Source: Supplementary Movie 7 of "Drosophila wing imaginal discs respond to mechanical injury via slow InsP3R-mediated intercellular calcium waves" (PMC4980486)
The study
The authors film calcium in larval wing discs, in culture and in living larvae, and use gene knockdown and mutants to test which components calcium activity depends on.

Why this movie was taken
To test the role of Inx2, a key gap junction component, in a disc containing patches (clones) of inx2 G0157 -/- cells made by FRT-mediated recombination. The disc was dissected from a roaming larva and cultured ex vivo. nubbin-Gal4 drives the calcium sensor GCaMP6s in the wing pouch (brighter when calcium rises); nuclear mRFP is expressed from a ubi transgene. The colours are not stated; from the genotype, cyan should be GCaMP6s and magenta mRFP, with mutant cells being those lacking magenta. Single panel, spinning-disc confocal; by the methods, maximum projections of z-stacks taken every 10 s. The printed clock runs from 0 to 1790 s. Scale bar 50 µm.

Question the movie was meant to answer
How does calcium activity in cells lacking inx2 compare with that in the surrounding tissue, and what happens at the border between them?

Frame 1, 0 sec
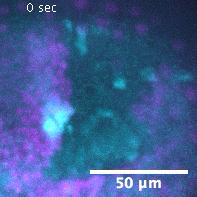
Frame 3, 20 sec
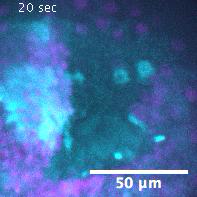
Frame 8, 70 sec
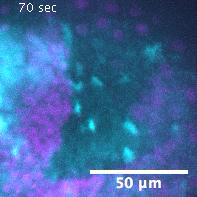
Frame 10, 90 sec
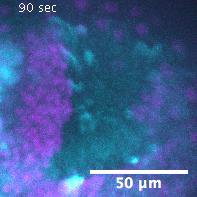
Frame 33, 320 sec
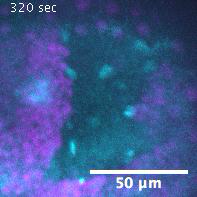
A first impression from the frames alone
Mutant border cells are more active 20-60 s after a wave arrives beside them. Each wave stops sharply at the clone, but border mutant cells are often lit as the adjacent wave fades (70, 610, 970-990, 1240, 1600-1620 s). The averaged measurement in the notes finds the excess in seven of eight waves, only in the first one or two cells. Similar chains also arise without waves (1470, 1730 s), so single cases do not prove it. Inference: weak heterotypic junctions, perdurance of Inx2 or an extracellular messenger could cause a late, shallow response.

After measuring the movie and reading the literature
Calcium waves leak late into mutant border cells
In one fly wing disc, after calcium waves reach a patch of cells lacking the gap-junction protein Inx2, the mutant cells within about 6 µm of the edge are on average more active and light up some tens of seconds late; the authors had already marked this border response, without timing it.

The limits come first. This is one clone in one disc, none of the other movies has a clone border, and no file tests a mechanism.

Cells lacking Inx2 form a patch beside a strip of normal cells. Waves sweep along the strip ten times in 30 minutes and stop sharply at the patch, which flickers with sparkles of its own. The first reader proposed that mutant cells nearest the border are more active just after each wave.

As an average, that is right. I traced the border from the nuclear marker and aligned every image row to the local arrival of the wave. At 3-6 µm into the clone, calcium 20-60 s after arrival exceeds all 161 circular shifts; beyond about 7 µm it does not. Dropping the two truncated waves changes nothing. After removing estimated stray light, the excess at 3-4 µm is present in ten of ten waves against each wave's own reference, but only four of ten stand out singly against shifted times, and event counting and a strip-dark comparison saw nothing. Inside the strip the rise is simultaneous over 13 µm; past the border it slips to 33 s at 6 µm as its size collapses. The delay is seen in eight of ten waves at 3-4 µm and nine of ten at 5-6 µm. Crops show discrete cells lit after the strip is dark.

As a matched control I drew virtual borders in the wild-type movie. Waves kept 0.70-1.34 of their amplitude at 6 µm, and the steepest lag was about 2 s/µm on both sides, against about 6 s/µm here beyond the border only. The kink and collapse belong to the clone edge; a lag of this order alone would be less telling.

The best reading is residual short-range transmission. Supplementary Fig. 4A shows Inx2-knockdown transients spreading 1-3 cells over tens of seconds, which fits. Other innexins, leftover Inx2, heterotypic junctions and a secreted messenger remain untested inference. Overhanging wild-type cells may add to the first 1-2 µm.

The source paper already says this: waves 'either stop at the clone border or propagate for a few cell diameters', and Fig. 2h shows the 1530-1620 s episode of this movie with an arrow for 'increased GCamp6s fluorescence at the inner boundary of the clone'. What remains new is the timing, the distance profile and the count over waves. I found no other openly licensed paper that measures them. The finding is real on average, mostly expected, and already reported.

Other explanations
1) Light spread from the bright strip: dominates within 1.5 µm; estimated 3% at 3 µm and <=1% at 4 µm from the mRFP edge. That estimate uses the red channel and nuclei, so green scatter could be somewhat wider; but growing delay and discrete cells lit after the strip is dark argue against. About 7% beyond 3 µm. 2) Wild-type cell bodies overhanging the nuclear border in the projection: should light with the strip; possibly 1-2 µm; about 10% for the late part. 3) Tissue-wide rise: no rise at 9-21 µm in the clone; about 3%. 4) Chance overlap with spontaneous sparkles: one clone, ten recurrent waves, shifts not independent, and two cruder tests negative; about 7%. Single chains such as 100-150 s or 1470 s can be spontaneous. 5) Extracellular messenger: not excluded, about 15%. 6) Mutant border cells trigger the waves: wave onset in the next 60 s 0.15 vs 0.27 by shift, n=47 onsets; no support.

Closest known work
Nearest: PMC4980486 (opened, the source): same movie, reports and marks the border response and spread of a few cells; new here is only the timing, distance profile and count. PMC5317010 (passages opened; wing disc waves, stopped by carbenoxolone): same tissue, no inx2 clone border in the passages found. PMC8601605 (passages opened): carbenoxolone gives isolated spikes; no clone border found. PMC5256874 (passages opened; follicle cells): inx2 RNAi abolishes transmission to neighbours; no border timing in the passages found. PMC5640625 (passages opened; astrocytes): fast proximal gap-junction and slower distal ATP components; analogy only. Searches 12, 13, 17, 18, 28-30, 33 gave no openly licensed paper measuring latency across an innexin clone border.

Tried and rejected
Event counting on 3D components: heavy merging at the border, no effect (8 vs 7.9). Strip-dark vs wave-free comparison: small control, inconclusive and reversed at 9-12 px. Row-shift specificity: weak. Mutant-to-strip triggering: no support. Sparkle-triggered averages: in the clone interior neighbours at 4-6 µm peak one frame late at 14% of the source, weak; in Inx2 RNAi (s7) slow rises, confounded by drift and long pulses. An earlier wild-type lag test without direction was replaced by matched virtual borders, which lowered my estimate of the slowing from about five-fold to about three-fold.

